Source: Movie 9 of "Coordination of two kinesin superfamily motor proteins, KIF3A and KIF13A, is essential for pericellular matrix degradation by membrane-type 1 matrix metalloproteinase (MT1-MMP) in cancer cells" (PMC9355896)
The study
The authors use siRNA knockdown and live imaging in HT1080 human fibrosarcoma cells to ask which kinesins (KIFs), motor proteins that move cargo along microtubules, carry vesicles containing MT1-MMP, a membrane-anchored enzyme that degrades extracellular matrix.

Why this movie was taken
It belongs to a set of four comparing MT1-MMP vesicles in cells given non-targeting, KIF3A, KIF13A or KIF9 siRNA; by file order this is the KIF3A siRNA condition (no label in the frames names the siRNA). Cells received the siRNA, then a plasmid for MT1-RFP (red, RFP-tagged MT1-MMP), and were seeded on a gelatin film on a glass-bottomed chamber. Single red channel, one panel, live confocal imaging (Zeiss LSM 980) at 37°C. One image every 2 s, 120 frames; the printed clock (min:s) runs from 00:00 to 03:58. Scale bar 20 µm.

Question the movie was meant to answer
How do MT1-RFP-containing vesicles behave, and where in the cell do they move, if at all, when KIF3A has been targeted by siRNA?

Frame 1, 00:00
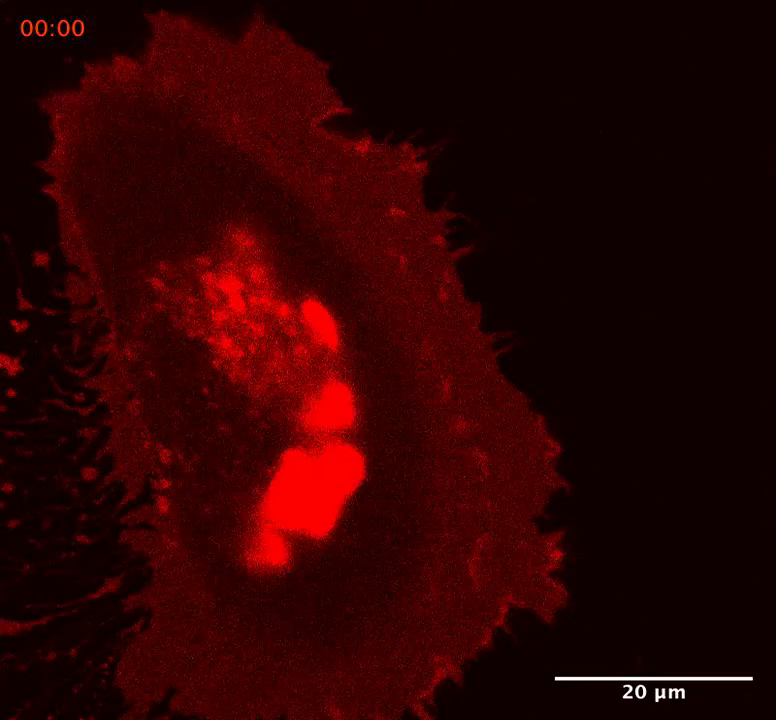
This HT1080 fibrosarcoma cell uses MT1-MMP, a membrane-anchored collagenase, to degrade matrix beneath it, and it must keep supplying the enzyme to its surface. In work on other cells, newly made and recycled MT1-MMP leaves the Golgi and endosomes in vesicles. Kinesins generally carry these outward along microtubules and dynein brings them back, before exocytosis and endocytosis exchange them with the plasma membrane. KIF3A is a motor subunit of kinesin-2, previously linked to MT1-MMP transport in macrophages (cited in PMC10494930), so its siRNA tests whether outward transport needs that motor.

At the start, MT1-RFP is already on the plasma membrane: a diffuse signal covers the spread cell and outlines its spiky margin, so surface delivery has occurred at some point, possibly before knockdown was complete. Inside, the protein is concentrated centrally, in a cluster of small puncta and several much larger bodies, the largest about 14 by 8 µm with an adjoining lobe. These are probably Golgi or endo-lysosomal membranes, or overexpression aggregates; saturation hides their internal structure. Only sparse, faint puncta lie in the broad peripheral cytoplasm. The threads and spots beside one flank look like retraction fibres and membrane left on the gelatin, suggesting that edge has withdrawn. The store alone does not show impaired export, because the study's non-targeting siRNA cell also holds a large, saturated central store; what matters is whether carriers leave it.

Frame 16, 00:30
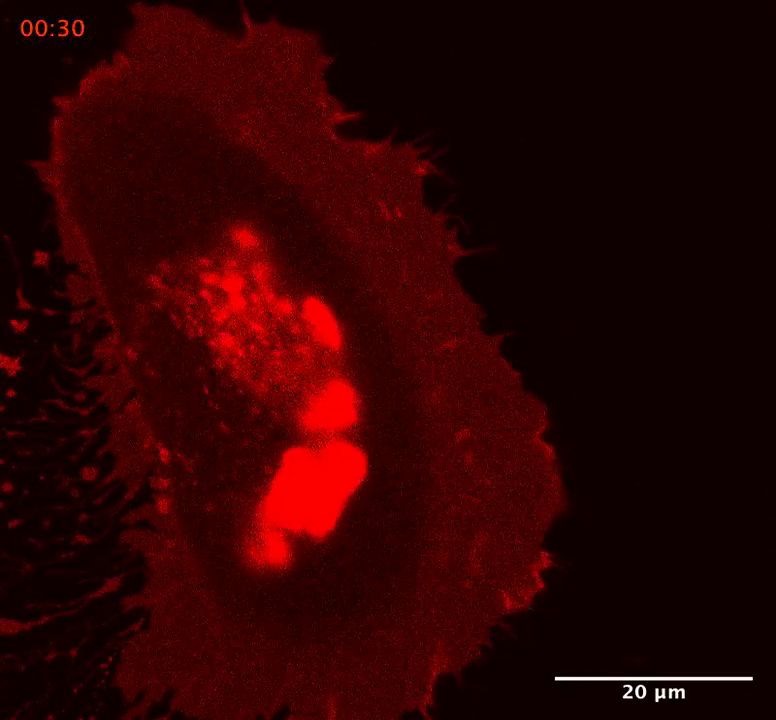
MT1-RFP stays concentrated in the cell centre over these 30 s, and no bright carrier can be followed from there to the margin. The large bodies hold their place to within about 0.2 µm, and nothing visibly buds from them. The neighbouring puncta keep nearly the same arrangement, shifting only locally. In macrophages, MT1-MMP vesicles at the cell periphery move at about 0.35 µm/s (PMC10494930), so a sustained run would cover about 10 µm, much of the distance to the edge, in this time. Its absence fits weak outward transport, but small, dim or out-of-focus carriers could be missed.

The faint peripheral structures, some of them short curved streaks, change shape and fade or reappear within a micrometre or two. They may be tubular endosomes or folds of the plasma membrane. Meanwhile the cell margin remodels: on the side opposite the retraction fibres, one spiky lobe withdraws by 2-3 µm while the adjoining notch fills into a smooth bulge. Actin-driven protrusion and retraction probably cause this, so the cell is still active and central retention does not reflect general arrest.

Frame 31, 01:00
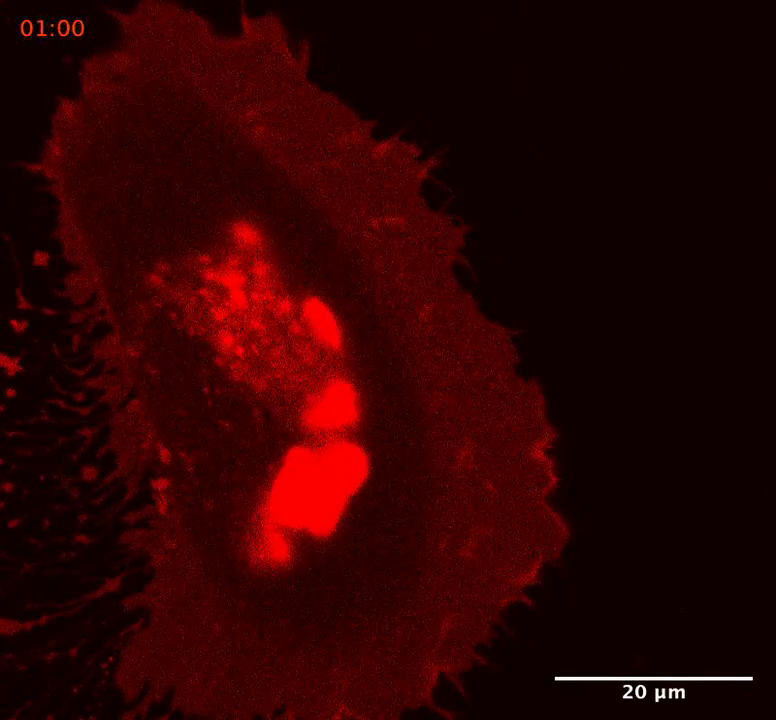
MT1-RFP remains held in the cell centre through the first minute, while the plasma membrane around it keeps remodelling. The large bodies neither travel nor visibly shed carriers, and the adjacent puncta again only regroup locally, with no bright vesicle traceable to the margin. This continues to fit weak outward transport, but without a control it cannot be assigned to KIF3A loss, and fast, dim carriers could escape notice.

The changes are at the edge facing away from the retraction fibres. Toward one end of the cell, a lobe withdraws by about 2 µm as the neighbouring notch advances, straightening the margin. Farther along that edge, a bright rim breaks up while another scalloped rim brightens. These are probably actin-driven ruffles, where folded membrane stacks existing surface MT1-RFP, so brightening need not mean new delivery. The spots beyond the opposite flank stay fixed, as expected for membrane stuck to the gelatin.

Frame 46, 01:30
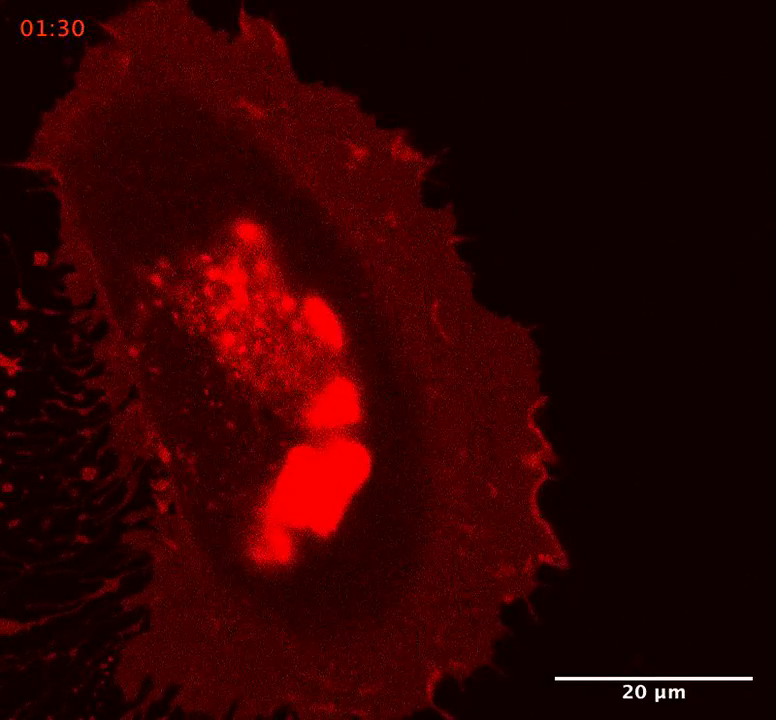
MT1-RFP still shows no sustained traffic from the central store to the margin, although the cell keeps reshaping its edge. The large bodies stay in place, and puncta in the cluster shift only locally. Small spots between the cluster and the retraction-fibre flank look crisper, but a slight focus change could explain that, and none makes a clear run.

The clearest new structure is in the peripheral cytoplasm, where a faint spot lengthens over about 25 s into a thin curved streak roughly 5 µm long. It grows from one place rather than arriving from the centre, so it is probably a tubular endosome or a fold of plasma membrane, and it does not demonstrate transport out of the store.

At the nearby edge, one lobe advances by about 1.5 µm, while the adjoining stretch draws into concave scallops with a continuous MT1-RFP-rich rim. That pattern suggests a lamellipodium buckling or folding back between adhesions, concentrating membrane already there. At the opposite flank, small gaps begin to open inside the margin beside bright spots that stay fixed, probably as the thin rear membrane peels from between its attachments.

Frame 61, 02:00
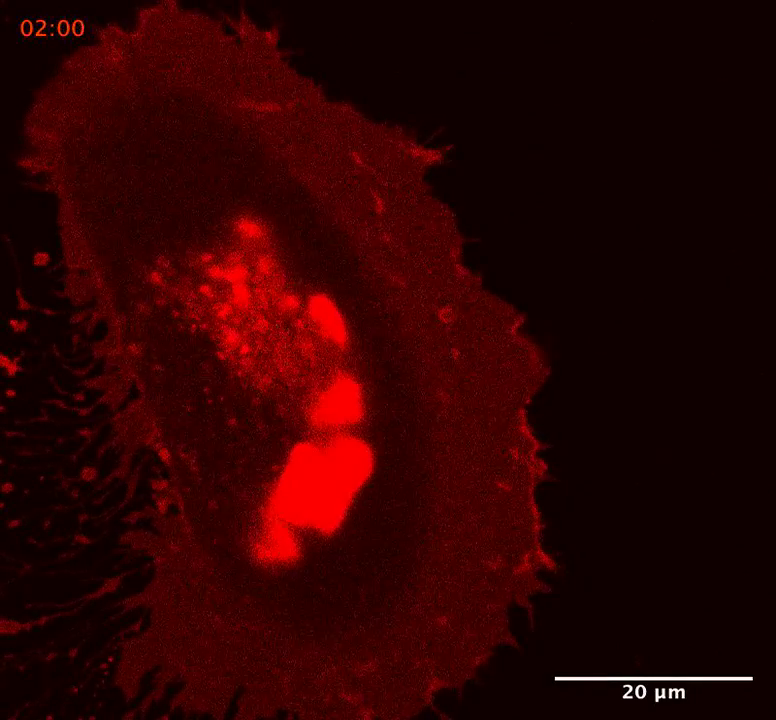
Two minutes in, the central MT1-RFP store still sends no traceable carrier to the margin, so outward transport still looks weak. The large bodies and the punctate cluster begin to move as one, by about 0.3-0.4 µm toward the ruffling edge, with neighbouring puncta keeping their order. A shift shared by the whole store suggests the cell interior moving, not individual vesicles being hauled.

The curved streak in the peripheral cytoplasm splits in two by about 01:36. One piece thickens and brightens, bends into a C, and by 02:00 is an almost closed ring about 2 µm across with a dimmer centre. The other, a spot, creeps about 1.5 µm away from it along the lamella, at roughly 0.06 µm/s. The curling piece could be a plasma-membrane fold closing into a macropinocytic cup, which would carry surface MT1-MMP inward. A tubular endosome breaking in two and curling is equally possible, and one confocal plane cannot show whether the ring has sealed.

At the nearby edge, one smooth lobe rounds outward and then becomes angular, while the adjoining scallops flatten into a straighter MT1-RFP-rich rim, probably as actin-driven protrusion fills the hollows. At the opposite flank the gaps widen, leaving new fibres between them, so the rear is letting go of the gelatin.

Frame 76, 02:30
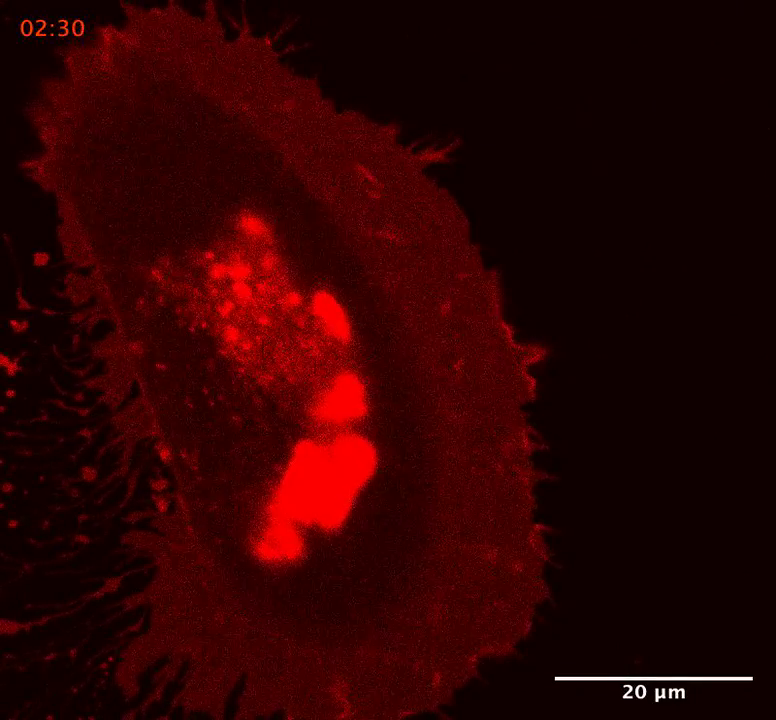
The cell is still reshaping its surface while its central MT1-RFP store sends out no carrier that can be followed to the margin. The large bodies and the puncta beside them shift together by about 0.4 µm toward the ruffling edge, the puncta largely keeping their arrangement, while the membrane remnants on the gelatin stay fixed. This slow, collective shift looks like the cell interior drifting, not motors hauling individual vesicles.

The peripheral ring loses its resolvable centre within a few seconds, becomes an irregular spot, and by 02:30 has less than half its earlier signal. It moves by less than 1 µm, so uptake is not confirmed: a closed macropinosome would probably persist and move inward, whereas a membrane fold could simply collapse or leave focus.

At the nearby edge, the angular lobe withdraws by 1-2 µm into spiky points as the adjoining notch advances and fills. Farther along, the MT1-RFP-rich rim thins and dims, probably as folded membrane flattens, so surface signal can fall locally without loss of enzyme. At the opposite flank the gaps deepen into slots separated by fibres, so the rear retracts as the front advances.

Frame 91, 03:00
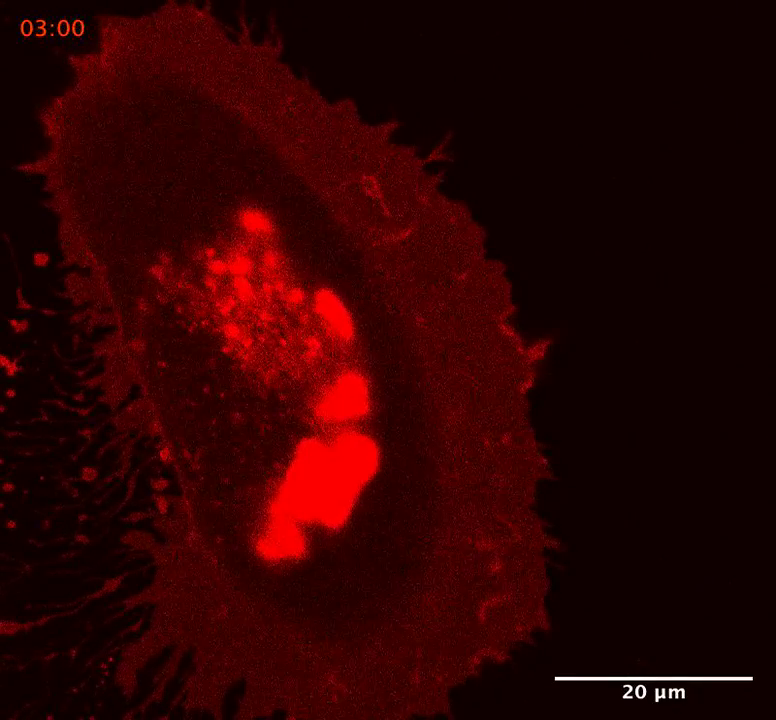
The cell moves forward at both sides while its central MT1-RFP store still feeds no visible carrier to its edge. The margin facing away from the retraction fibres advances by about 1 µm and turns from smooth to finely toothed, probably by actin assembly, so protrusion does not need a visible burst of MT1-MMP delivery. At the opposite flank, the slots between fibres lengthen and expose another 13 µm² or so of gelatin, leaving MT1-RFP-bearing membrane behind. One end of the cell also draws back by roughly 1 µm.

In the thin cytoplasm behind the advancing edge, one streak opens into a narrow loop, with a clear tail by 02:56, and a nearby arc lengthens to nearly 5 µm. Both form in place, most likely as dorsal membrane folds, though tubular endosomes remain possible. The earlier ring's remnant fades almost completely without moving inward, weakening the case for a sealed macropinosome.

More puncta become distinct on the cluster's side nearest the large bodies, through short hops or a slight focus change. The large bodies creep a further 0.3 µm or so toward the protruding edge.

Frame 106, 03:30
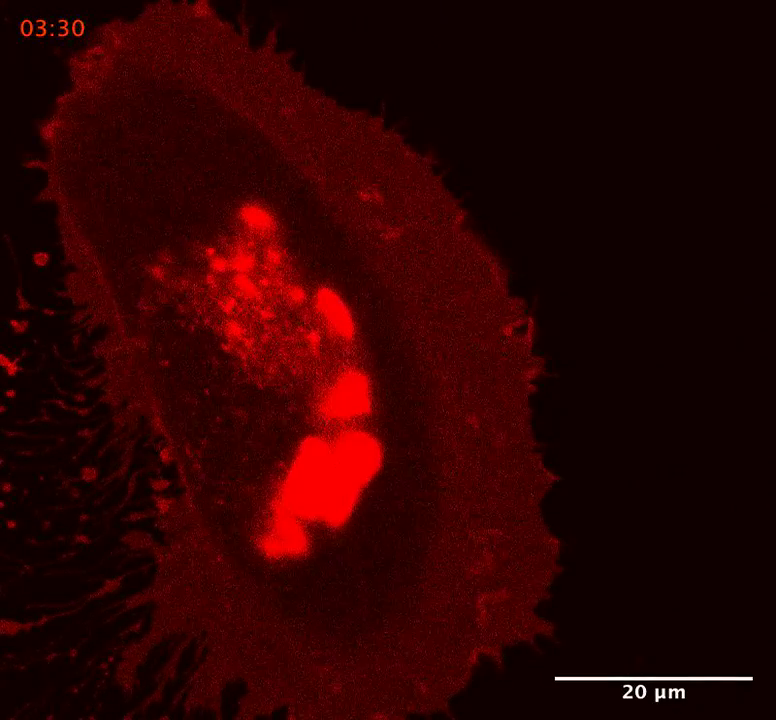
The cell keeps folding and extending its surface membrane, while its central MT1-RFP store still sends no carrier that can be traced to the margin. The puncta again only regroup locally, and the large bodies creep roughly another 0.3 µm toward the protruding edge.

At that edge, a spiky protrusion becomes two prongs by about 03:24, then by 03:30 an MT1-RFP-rich rim surrounding a dark gap 1-2 µm across. This is probably a ruffle folding back around medium, as in an early macropinocytic cup, but neither sealing nor uptake is visible. Nearby, the margin loses spikes on one side and advances by 1-2 µm farther along, so protrusion is local.

Behind the edge, the loop's tail reaches the nearby arc and breaks from the loop by about 03:04, leaving a small ring and a branched arc. The ring contracts to a compact spot and the arc shrinks to a patch by 03:30, both within a few micrometres of where they formed. Breaking and branching could be tubular endosomes dividing or membrane folds rearranging; this one membrane marker cannot separate them. At the opposite flank the slots keep lengthening, so rear retraction continues.

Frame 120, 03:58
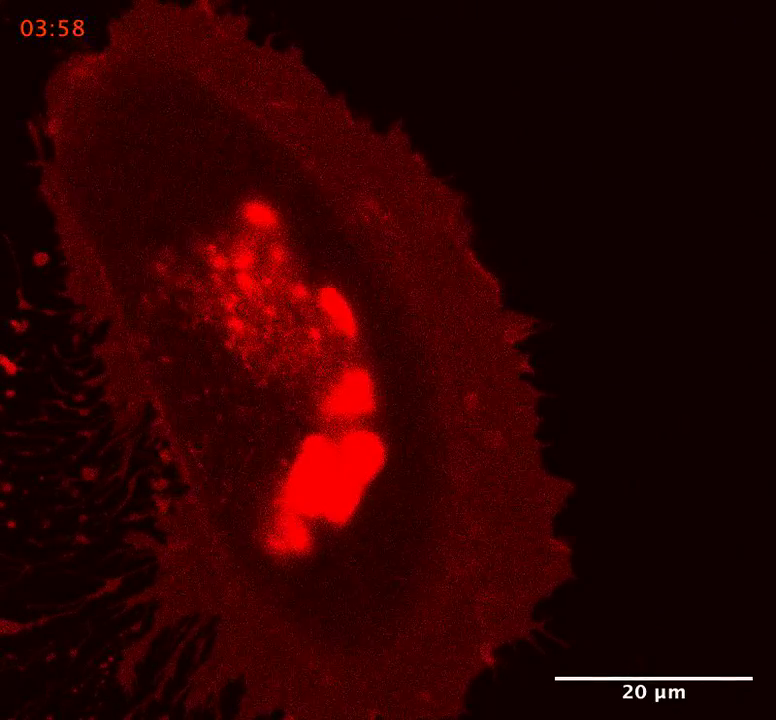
The cell ends the movie still remodelling its surface, with its central MT1-RFP store sending out no traceable carrier. The gap inside the MT1-RFP-rich rim narrows from about 03:34 and is lost by about 03:48. The site then opens outward into a spiky fan rather than leaving an inward-moving vesicle, favouring a ruffle that unfolded over completed macropinocytosis.

Next to it, a smooth lobe withdraws by about 1.5 µm, keeping a thin bright rim, while the margin farther along advances by 1-2 µm. A small peripheral spot creeps about 2 µm roughly parallel to the edge. At under 0.1 µm/s, this is much slower than a sustained kinesin run and probably reflects membrane or cytoplasmic flow. At the opposite flank the slots reach farther into the cell, leaving long fibres on the gelatin.

The large bodies shift by a further 0.3-0.5 µm toward the advancing side, and the puncta go with them. Over four minutes MT1-RFP leaves the store by no visible route. In the study's non-targeting siRNA movie, by contrast, puncta run through the cytoplasm and tubules grow out of the store at roughly 0.4 µm/s. The contrast fits impaired outward transport after KIF3A targeting, but it rests on one cell each, without knockdown shown. Existing surface MT1-RFP shows that delivery was not always absent.

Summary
HT1080 cells place MT1-MMP on their surface to digest matrix. Vesicles are thought to supply it, with kinesins moving them outward along microtubules and dynein moving them inward. From 00:00, MT1-RFP coats the plasma membrane but is most concentrated in a central cluster of puncta and several large, saturated bodies. Over four minutes the puncta only regroup locally, and no carrier can be followed to the margin.

The cell stays active and edges forward. Its margin facing away from the retraction fibres ruffles and advances by up to about 2.5 µm. At the opposite flank, gaps begin to open by 01:00-01:30 and lengthen to 03:58, exposing roughly 70 µm² of gelatin crossed by fibres. Between 00:00 and 03:58 the large bodies and the punctate cluster drift together by 2.0-2.4 µm toward the advancing side, mostly after 01:30, while remnants on the gelatin stay fixed. Streaks, rings and arcs form in the lamella, split or branch, and fade (01:30-03:58), probably as membrane folds or tubular endosomes.

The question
MT1-RFP vesicles stay mostly in the cell centre, make short local movements and show no sustained run toward the edge. Comparing 00:00, 01:00, 02:00, 03:00 and 03:58 shows this retention. The only net movement of the store is its collective drift, at about 0.01 µm/s, far below the roughly 0.35 µm/s reported for MT1-MMP vesicles in macrophages (PMC10494930). The few directed movements elsewhere are slow shifts of lamellar structures that did not come from the store. In the study's non-targeting siRNA movie, puncta run through the cytoplasm and tubules grow out of the store, one by about 12 µm in 30 s. The difference fits impaired outward transport after KIF3A targeting. It does not prove it: there is one cell in each movie, knockdown is not shown, and dim or out-of-focus carriers could be missed. The large central store is not evidence, because the control cell has one too; overexpression could contribute. Surface MT1-RFP shows earlier delivery.

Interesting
First, the cell leaves MT1-RFP-positive fibres and round spots on the gelatin. Bright spots inside the rear margin at 00:00 stay put as gaps open around them (01:30-03:58). Some could be migrasomes, swellings known to form on retraction fibres (PMC9950420), leaving protease behind the cell. I am confident of the deposits, not their identity. Tetraspanin-4 labelling and fluorescent gelatin would test identity and activity.

Second, the central store drifts as a unit while a diffuse patch at the cluster's tip becomes a compact body, mostly within the first minute, and then enlarges. The drift probably follows nuclear or whole-cell movement; compaction could be vesicle fusion or a focus change. Confidence is high for drift, low for fusion. Nuclear, Golgi and LAMP1 markers with z-stacks would help.

Third, lamellar streaks divide: one splits by 01:36, with one half curling into a ring by 02:00, and a loop loses its tail by 03:04. They could be failed macropinocytic cups that briefly concentrate surface enzyme, or tubular endosomes undergoing fission. I am confident that they divide but not of what they are. Fluorescent dextran, an endosome marker, an actin marker and a general membrane dye would separate uptake, fission and folding.

